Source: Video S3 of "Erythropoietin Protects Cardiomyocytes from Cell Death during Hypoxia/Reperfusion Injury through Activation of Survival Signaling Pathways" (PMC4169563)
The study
The authors expose H9C2 cells, a myoblast line from embryonic rat heart, to low oxygen and then restore oxygen and nutrients (hypoxia/reperfusion, a culture model of heart ischaemia/reperfusion). They test what the hormone erythropoietin (EPO) does to the cells.

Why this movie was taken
It is the EPO-pretreated condition of a live calcium imaging set; the other movies show untreated control cells and cells given hypoxia/reperfusion without EPO. EPO (20 U/ml) was given 24 h before hypoxia and again when hypoxia began. Hypoxia (1% oxygen, no serum or glucose) lasted 8 h; reperfusion means replacing that medium with fresh DMEM plus 10% serum. Green is Fluo-4 AM, a cell-permeant calcium dye, brighter when calcium rises, loaded before hypoxia. Single-panel confocal view, 512 by 512 pixels, 56 frames. The paper gives a time series of "about 0.2 secs for 15 mins"; the real interval between these frames is unclear. No clock or scale bar is visible in the first and last frames, and the moment of medium change is not stated.

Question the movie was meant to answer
In EPO-pretreated cells, does the calcium signal change in level or location within the cells during reperfusion after hypoxia, and if so, how?

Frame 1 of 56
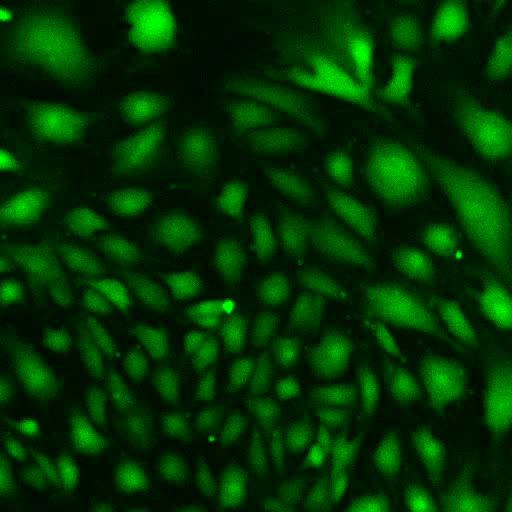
These H9C2 myoblasts are attached and still holding Fluo-4 after their EPO-protected hypoxia, so most plasma membranes are probably intact: spindle-shaped and polygonal cells fill the field, with little dye between them. Resting myoblasts keep cytosolic calcium near 100 nM by pumping it into the endoplasmic reticulum (SERCA) and out of the cell (the plasma-membrane calcium ATPase and the sodium-calcium exchanger), while mitochondria buffer surges. In other cardiac models, hypoxia starves the pumps of ATP and loads cells with acid and sodium. Restoring oxygen and normal pH then drives proton extrusion in exchange for sodium, and the exchanger can reverse, flooding cytosol and mitochondria with calcium. EPO receptor signalling through JAK2 and PI3K-Akt might limit this, and the movie tests whether calcium shifts in level or place.

For now, most cells carry a moderate, diffuse signal that peaks over the cell centre, where the nucleus lies and the cell is thickest, with no clear puncta or nuclear exclusion. A few cells are much brighter, including a cluster at the sparse edge; they may hold more calcium, or simply more dye or thickness, since Fluo-4 is not ratiometric. One frame cannot show whether reperfusion has begun.

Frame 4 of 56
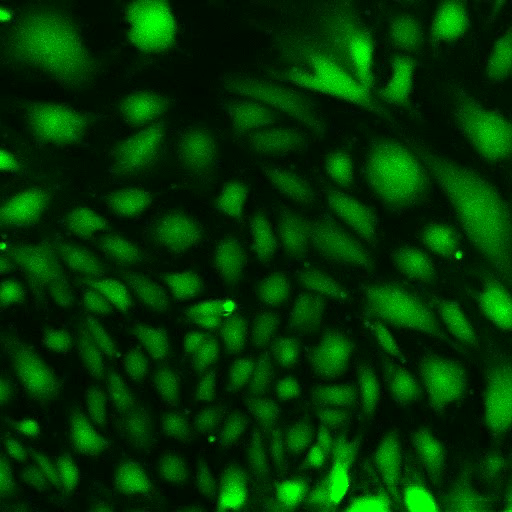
Calcium has probably surged in a group of myoblasts along one edge of the field, while most of the population stays at its starting level. These cells hold steady through frame 3, then brighten sharply in frame 4. Several nearly saturate, and a neighbour brightens mainly in the half nearest that edge, so shape change or slow dye loss is unlikely.

Such an onset suits channel-driven flux. Fresh medium could be arriving: serum lipids, or ATP released by flow-stressed cells, would act through Gq and phospholipase C to make IP3, which opens endoplasmic reticulum calcium channels. Sodium-calcium exchanger reversal on reoxygenation is an alternative. Nothing here separates these, or confirms the medium change.

Cells along the same edge but farther to one side barely respond, suggesting a local start or differing sensitivity. However, if the confocal scan reaches that edge last, it may have caught the beginning of a field-wide rise. The next frames should distinguish these.

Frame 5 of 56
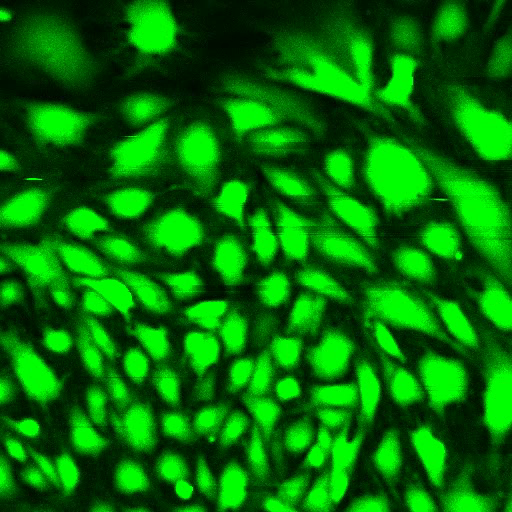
Nearly all the myoblasts have now joined the calcium surge, with typical dense-region cells at about 2.5 times their starting signal and many saturating. A few dense-region cells and most of the sparse margin stay near baseline, so a global gain change is unlikely. The edge group led, its neighbours along the same edge followed one frame later, and the opposite, sparse margin has hardly begun. The stimulus therefore probably swept across the field, although a line-by-line scan exaggerates such an order. Some early responders are already dimmer.

This quick sweep favours a bathing stimulus over slow relay between cells. A rounded bright body appears among the cells near the leading edge, a bright particle that sat beside one cell is gone, and streaks cross the scan, all consistent with fresh medium arriving. Serum-driven IP3 release fits this speed well; flow-evoked ATP or exchanger reversal remains possible.

Several cells peak over the presumed nucleus, where calcium can enter through nuclear pores, although thickness and Fluo-4's nuclear brightness could exaggerate this. EPO evidently does not abolish the initial rise. Recovery will show whether the pumps still work.

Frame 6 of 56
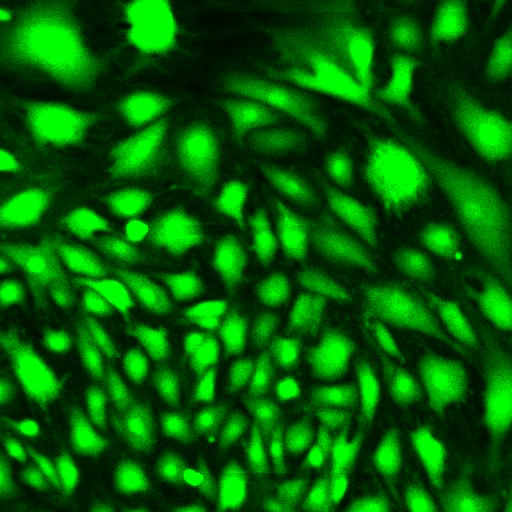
Many of these myoblasts are already clearing the calcium surge, while a minority are only now reaching theirs. Across the centre and the flank with the large spread cells, most saturated cells fall back to graded signals. Meanwhile a large cell and several neighbours at the sparse margin, dim one frame ago, brighten strongly, as do a few small cells in the dense region. Opposite changes within the same frame argue against bleaching or a focus shift, and show that some apparent non-responders were merely delayed. Later arrival of the stimulus could explain the margin, where the late cells cluster; variable receptor number or IP3 build-up better suits those scattered in the dense region.

The decline probably combines closing of release channels with calcium removal by SERCA, the plasma-membrane pump and the exchanger. That suggests many EPO-treated cells retain working, ATP-supplied clearance. The large spread cells keep a peak over the presumed nucleus as their periphery fades; slower nuclear clearance or greater thickness could each produce it.

A rounded, saturated body about the size of a small cell has settled beside a larger cell where there was none one frame ago. It is probably a detached cell or fragment carried in by moving medium, so its brightness is not part of the attached cells' response.

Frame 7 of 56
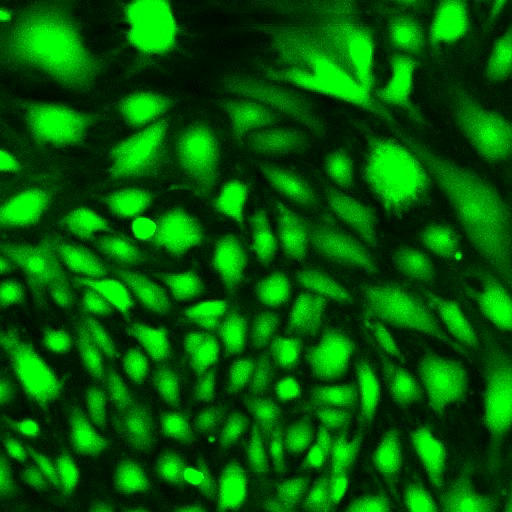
The dense-region myoblasts continue clearing calcium, each on its own schedule. Several small cells that were bright one frame ago drop sharply, as does a long spindle cell near the sparse margin, while immediate neighbours hold steady or brighten modestly. This patchwork suggests that each cell's own release and clearance set its timing once the shared stimulus has arrived. Tight coupling through gap junctions would probably have smoothed such differences. Renewed calcium release or a late first response could explain the risers.

In some decliners, the bright centre over the presumed nucleus now fades too, leaving a weak central peak. Calcium therefore does not appear trapped there. Delayed nuclear clearance remains possible, but thickness and earlier saturation could mimic it.

The large spiky cell is clearing as well: about three quarters of it was saturated at the surge and less than a third is now, leaving a graded rim around a saturated core. A rounded cell with thin processes remains mostly saturated. It may be slow to clear calcium, or rounding may simply put more dye in the light path. Most cells keep their outlines, with no obvious widespread dye loss, so the surge has not visibly ruptured them.

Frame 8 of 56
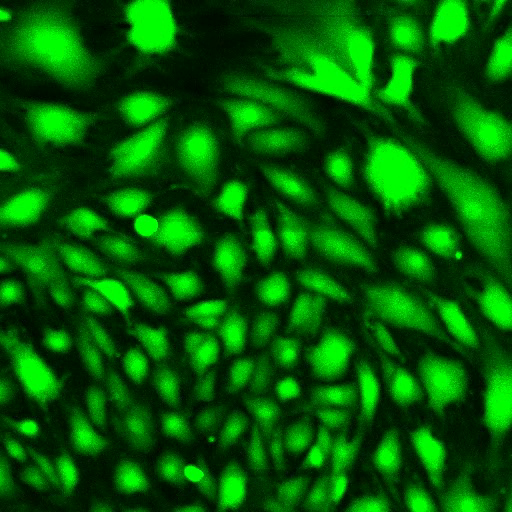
Calcium is rising again, modestly, in a group of myoblasts toward the sparse margin, while much of the dense region holds steady or keeps clearing. The large spiky cell, its spread and elongated neighbours and several small cells nearby all brighten together, the elongated cell by about a fifth. Some small cells on the opposite flank dim slightly, so recovery is not a simple decline.

A regional rebound could reflect a second round of IP3-driven release, or calcium entry through store-operated channels refilling the endoplasmic reticulum; continued sodium-calcium exchanger reversal is also possible. Because so many neighbours brighten by a similar small amount, and the change grades smoothly from one side of the field to the other, a slight focus tilt after the medium disturbance could contribute.

The rise involves both periphery and centre, with the presumed nuclear region still brightest, so calcium shows no clear relocation. Saturation has spread again over about half of the spiky cell, but its rim stays graded. It keeps its dye, so renewed calcium has not visibly ruptured its membrane.

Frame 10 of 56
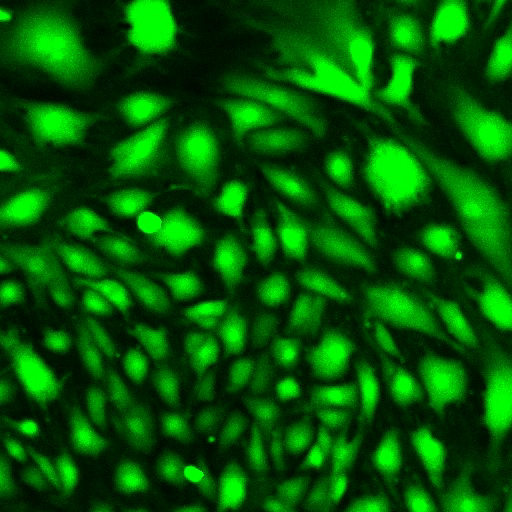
Calcium is now changing cell by cell on a lower, partly recovered background. In the dense region, a crescent-shaped cell still nearly saturated at frame 8 clears over two frames, ending close to one of its neighbours. Farther toward the sparse margin, a small spindle cell brightens and stays up while the cell beside it fades, and an elongated cell rises then partly falls back. Opposite changes in touching cells argue against focus drift as the main cause and again suggest weak coupling.

Such asynchronous pulses suit IP3 receptors, which open and then inactivate as calcium rises, with SERCA refilling the store between releases. That would require working ATP supply, but these few frames do not establish repeated oscillations in any one cell.

The spiky cell's saturated core shrinks again, so the regional rebound in frame 8 did not develop into a sustained second rise and this cell is still clearing. The brightening spindle cells rise throughout their bodies while keeping a central peak, with no clear calcium relocation.

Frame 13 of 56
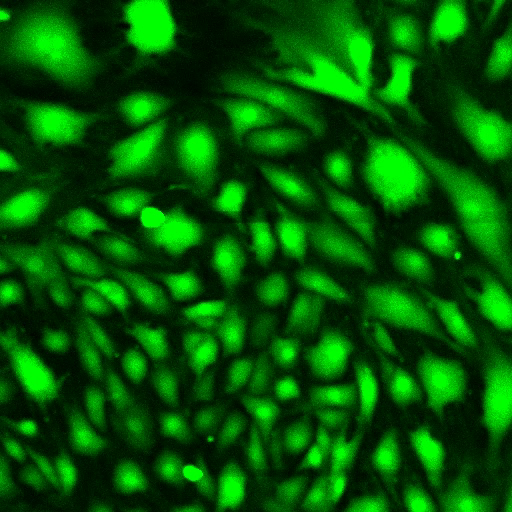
Several dense-region myoblasts now fire brief calcium pulses and recover on their own, while most larger cells hold their partly recovered level. The crescent-shaped cell brightens along its body at frame 11, stays high at 12 and is back near its starting level by 13. A small cell elsewhere peaks already at frame 11 and has recovered by 13. A rounded cell peaks only at 12 and then falls slightly below where it began, just as two more small cells approach their own peaks at 13. Adjacent cells mostly do not follow, again suggesting weak coupling.

These rise-and-fall events strengthen the case for IP3 receptor release followed by SERCA and plasma-membrane clearance, though brief calcium entry could look similar. If the 56 frames span 15 minutes, each pulse lasts tens of seconds, typical of IP3-driven transients in other cells. No cell yet shows repeated oscillation here.

The spiky cell keeps a saturated core but its rim has continued to dim, so it shows partial recovery; the rounded cell with thin processes shows little. The pulsing cells keep their central peak, with no sign of relocation.

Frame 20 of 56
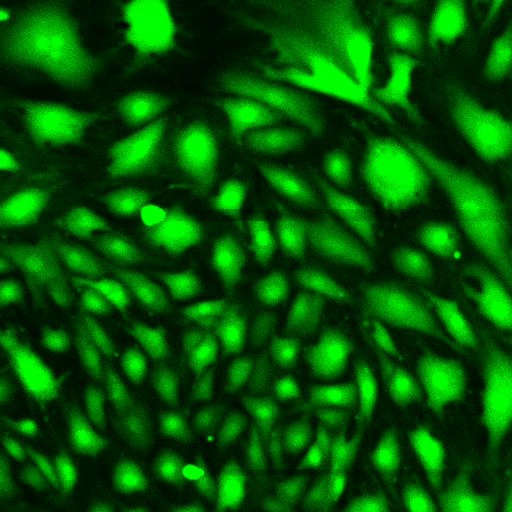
Most larger myoblasts now hold a steady, partly recovered calcium level, while several dense-region cells begin to repeat their pulses. The crescent-shaped cell that pulsed at frames 11 and 12 jumps along its body at frame 15, partly declines by 17, climbs again through 18 and 19, then returns near its starting level at 20. A small cell that peaked at 13 falls by almost half by 17 and peaks again at 19 to 20, and a dim neighbour rises with that second pulse. This is the first good evidence of repeated calcium release, and it comes from more than one cell.

Repeats fit IP3 receptors opening and inactivating while SERCA refills the store, which would need working ATP supply; intermittent calcium entry remains possible. Other dense cells fire once in this window, on different frames, so each probably sets its own pace.

The stable majority suggests that calcium entry and removal have reached balance, but Fluo-4 cannot show whether that level is normal. The spiky cell keeps a graded rim around its saturated core, and the active cells show no lasting relocation of calcium.

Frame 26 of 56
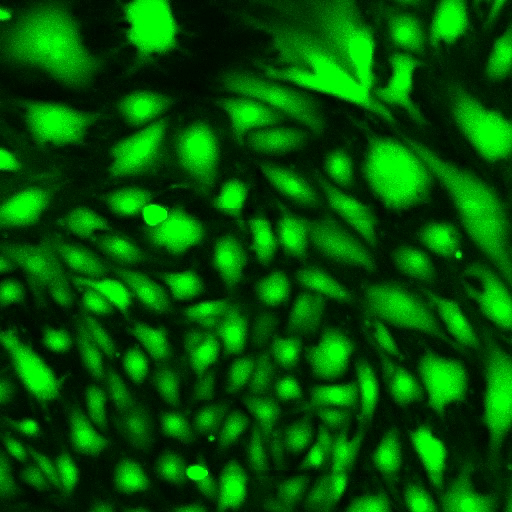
The crescent-shaped myoblast now behaves as a calcium oscillator. It climbs from frame 21 to a peak at 23, falls back over 24 and 25, and surges again at 26. With the earlier rises, its pulses recur roughly every three to four frames, or about once a minute if the movie spans 15 minutes. Repeated release through IP3 receptors with SERCA refilling remains the likeliest mechanism, probably sustained by serum agonists and by calcium entry that replaces what is pumped out. Rhythmic entry alone is not excluded.

A small cell elsewhere in the dense region oscillates too, more slowly: it drops by frame 21, stays low, then peaks at 25, its third pulse at intervals of about six frames. Two dim neighbours are brightening by 26, one of them to nearly twice its low at frame 23. Different periods in different cells again suggest that each cell mostly paces itself.

Most larger cells hold their level, without a new shared surge or visible dye loss. The spiky cell keeps a saturated core and graded rim. The oscillating cells brighten along their bodies, so calcium changes in level without clear relocation.

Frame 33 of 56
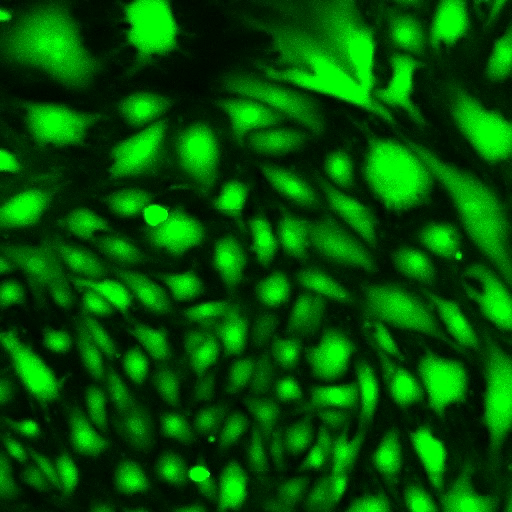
At least six dim myoblasts in the dense region pulse within frames 27 to 29, while the larger cells hold their partly recovered level. A spindle cell brightens along its body and peaks around 28, doubling its resting signal. A small cell nearby stays high through 29, and others toward the edge that led the first surge peak at 27 or 28, the strongest rising by about four fifths. By 31 to 32 nearly all are dim again.

Such overlap among separated cells, with steady cells between them, is somewhat more than independent timing would readily give. A shared extracellular signal such as released ATP, or a small medium disturbance, could have nudged cells whose stores were already refilled, and limited coupling is possible; chance is not excluded. Rapid full recovery again fits IP3 receptor release followed by active clearance.

The crescent-shaped cell stays high from 26 to 27, dips by 29, and holds a slightly raised level through 30 to 33 without a sharp peak. The spiky cell keeps its saturated core and graded rim, and calcium still shows no clear relocation.

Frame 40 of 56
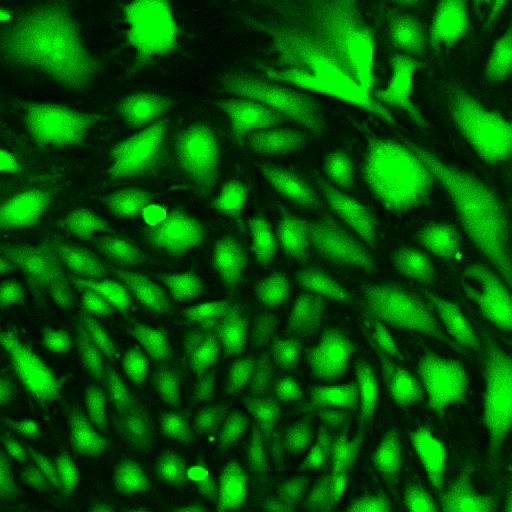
Calcium is near steady in the larger myoblasts, while several dense-region cells pulse again, more weakly than around frame 28. One dim cell peaks at frame 34, a spindle cell brightens along its body at 35 to 36 and is dim by 37, and another cell peaks at 36. The crescent-shaped cell also fires at about 36 and again at 39, close to its earlier spacing. The small dim cell that shared the pulse around 28 is only slightly raised from 37.

The spread of peaks over three or more frames looks looser than the previous cluster, as expected if each cell refills and releases at its own pace, perhaps after a shared nudge. Second and third pulses suggest that stores are being refilled, presumably through SERCA and calcium entry, though entry alone remains possible. The smaller amplitudes are consistent with fading IP3 production or receptor desensitisation to serum.

The steady majority suggests balanced entry and removal, with no delayed overload or widespread dye loss. The spiky and rounded cells keep saturated cores, and calcium shows no clear relocation.

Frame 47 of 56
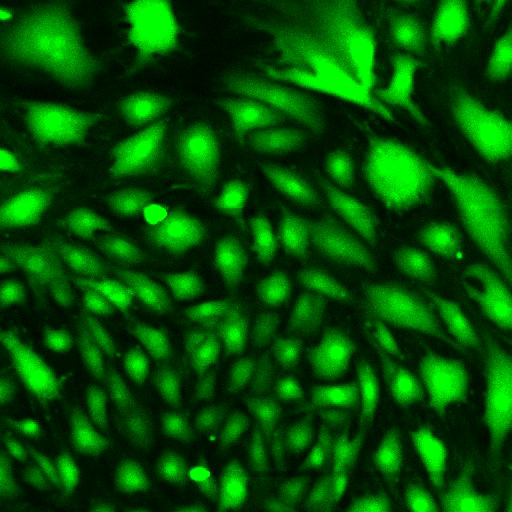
The crescent-shaped myoblast releases calcium again, while almost every larger cell holds its level. It dips from frame 40 to 41, brightens along its body to a peak at 42 to 43, and has fallen back by 45. The interval since its pulse at 39 matches its earlier rhythm, so its store is presumably still being refilled by SERCA and calcium entry, with enough residual IP3 to trigger release; rhythmic entry alone remains possible. Its touching neighbours do not follow, which favours control within the cell. From about frame 45 small bumps appear at one end of this same cell, possibly early blebs.

A mechanical change starts as well. The elongated cell beside the spiky cell has kept a long process along its neighbour's flank; over frames 46 and 47 that process shortens and thins. Its body shows no calcium pulse, so loss of adhesion or ordinary contraction could explain this.

The population dims only slightly, which argues against a delayed second overload or sudden dye loss in this window. The spiky and rounded cells keep saturated cores, and calcium shows no lasting relocation.

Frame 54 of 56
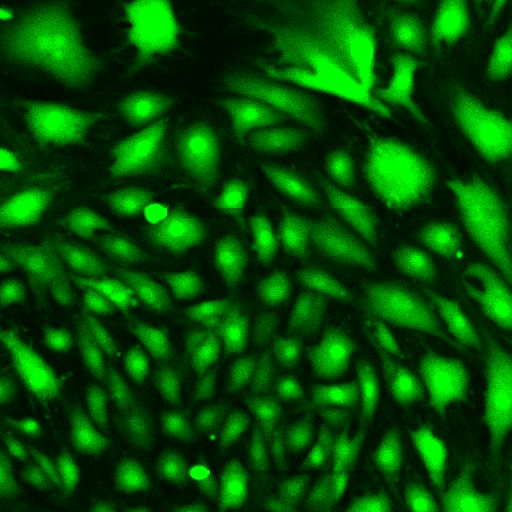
The clearest change is mechanical: the elongated cell beside the spiky cell completes withdrawal of its process, keeping a thin link at frame 48, separated by 49 and blunter by 54. Its body brightens by only about 5 to 10 per cent as it shortens, which thickening could produce, so there is no clear calcium trigger. Ordinary adhesion turnover could explain the release; serum lipids acting through RhoA and myosin contraction are another possibility.

At one end of the crescent-shaped oscillating cell, which now looks patchy, small rounded Fluo-4-containing bodies become distinct around frames 52 to 54. They may be blebs, where membrane lifts off its actin cortex and fills with cytoplasm, though attached debris could look similar. The cell keeps its dye, so this does not show that it is dying.

Calcium activity is weak but not absent. A small cell near the edge that led the first surge pulses at 49 to 50, rising by about a third, and is back by 52. The field dims slightly to frame 52, then partly rebounds, so bleaching alone does not explain it. The spiky and rounded cells keep saturated cores, and calcium does not clearly relocate.

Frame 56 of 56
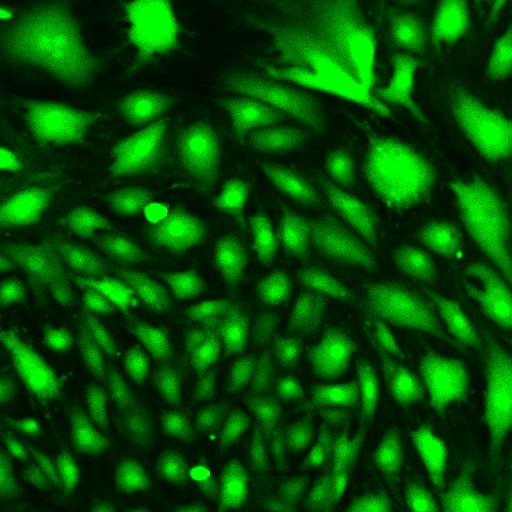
The myoblasts end the movie in calcium balance: over frames 54 to 56 there is no large pulse, though a few dense-region cells still flicker and the crescent-shaped cell brightens slightly. The small bodies at its end persist while it keeps its dye, so if they are blebs they have not led to visible rupture.

Across the movie, these EPO-treated cells show a fast, nearly shared calcium surge, partial clearance within a few frames, then repeated pulses in a minority of dense-region cells, sometimes overlapping. The typical cell ends at about one and a half times its starting signal, so recovery is incomplete. The likeliest explanation is serum-driven IP3 release followed by SERCA and plasma-membrane pumping, with enough ATP to hold a plateau, but no inhibitor tests this here.

Calcium changes mainly in level. The central peak was there from the start and becomes only slightly stronger, and Fluo-4 does not resolve mitochondrial uptake here. The spiky cell has recovered partly, from about three quarters saturated at the surge to about a fifth; the rounded cell with thin processes recovers less.

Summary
Myoblasts keep cytosolic calcium low by pumping it into the endoplasmic reticulum and out across the plasma membrane. Receptor-triggered IP3 can release the store, and reperfusion can add calcium entry. These EPO-treated cells began with moderate, diffuse Fluo-4 signal (frames 1–3). At frame 4 cells along one edge surged; at frame 5 nearly all others followed, typically to about 2.5 times their starting signal, with the sparse margin last. Rounded bright bodies arrived at frames 5–6, consistent with medium flow. Most cells began clearing by frame 6, and a regional rebound followed at frame 8. From about frame 10 larger cells held a plateau while several dense-region cells pulsed repeatedly. A crescent-shaped cell peaked every three to four frames for much of frames 12–43, another about every six (13, 19, 25), and at least six cells pulsed together at 27–29. Activity was weaker after about frame 40.

Serum-driven IP3 release followed by pumping is the likeliest mechanism, but calcium entry, including exchanger reversal, was not excluded. Cells largely kept their dye, with no visible rupture. The spiky cell cleared partly, from about three quarters saturated at frame 5 to about a fifth at the end.

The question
Mostly answered for level, less so for location. Calcium surges at frames 4–5, falls partly from frame 6, then stays nearly steady. The typical cell ends at about one and a half times its frame 1 signal, so recovery is incomplete.

Location changes little. In cells that never saturate, the centre-to-edge ratio rises only gradually, from about 1.7 to 1.85. Slight nuclear enrichment is possible, but spreading, background or focus could do the same. Fluo-4 does not resolve mitochondria here.

The other movies look different. Control cells show no surge, only slow dimming. Untreated hypoxia/reperfusion cells start with signal concentrated over the nuclei, about four times the surrounding cytoplasm, show no comparable surge, dim at frames 9–10, are surrounded by small vesicles by frames 11–14, and end with faint granular perinuclear rings. The EPO cells show none of this widespread change, which fits protection; but this is one movie per condition, with different cell density and settings, so it does not prove it. The medium change is unmarked, and the three movies have different frame counts, so times in minutes are uncertain.

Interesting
1. Several dense-region cells oscillate with different periods, yet six pulsed together at frames 27–29. This suggests pacing within each cell, perhaps nudged by a shared signal. I am confident of the repeats, less so of the mechanism; the overlap is only somewhat beyond chance. Blocking IP3 receptors or phospholipase C, and separately removing external calcium, would test release; apyrase and dye transfer would test ATP and coupling.

2. Larger cells and those near the sparse margin stay more raised than small, crowded ones (median about 1.65 against 1.4 times start), and only a few small cells return fully. Density or cell state might alter calcium entry or clearance. Confidence is low to moderate, because thickness, dye loading and saturation also matter. Ratiometric calcium imaging across plating densities would test it.

3. An elongated cell withdraws its process from beside the spiky cell over frames 46–49 without a calcium pulse, and the crescent-shaped oscillator grows bumps from about frame 45 that become small rounded bodies by 54. Both are clear; their causes are not. RhoA-driven contraction could underlie each, with adhesion turnover or debris as alternatives. Imaging myosin, adhesions and membrane with and without a ROCK inhibitor, plus serum-free reperfusion, would help separate them.

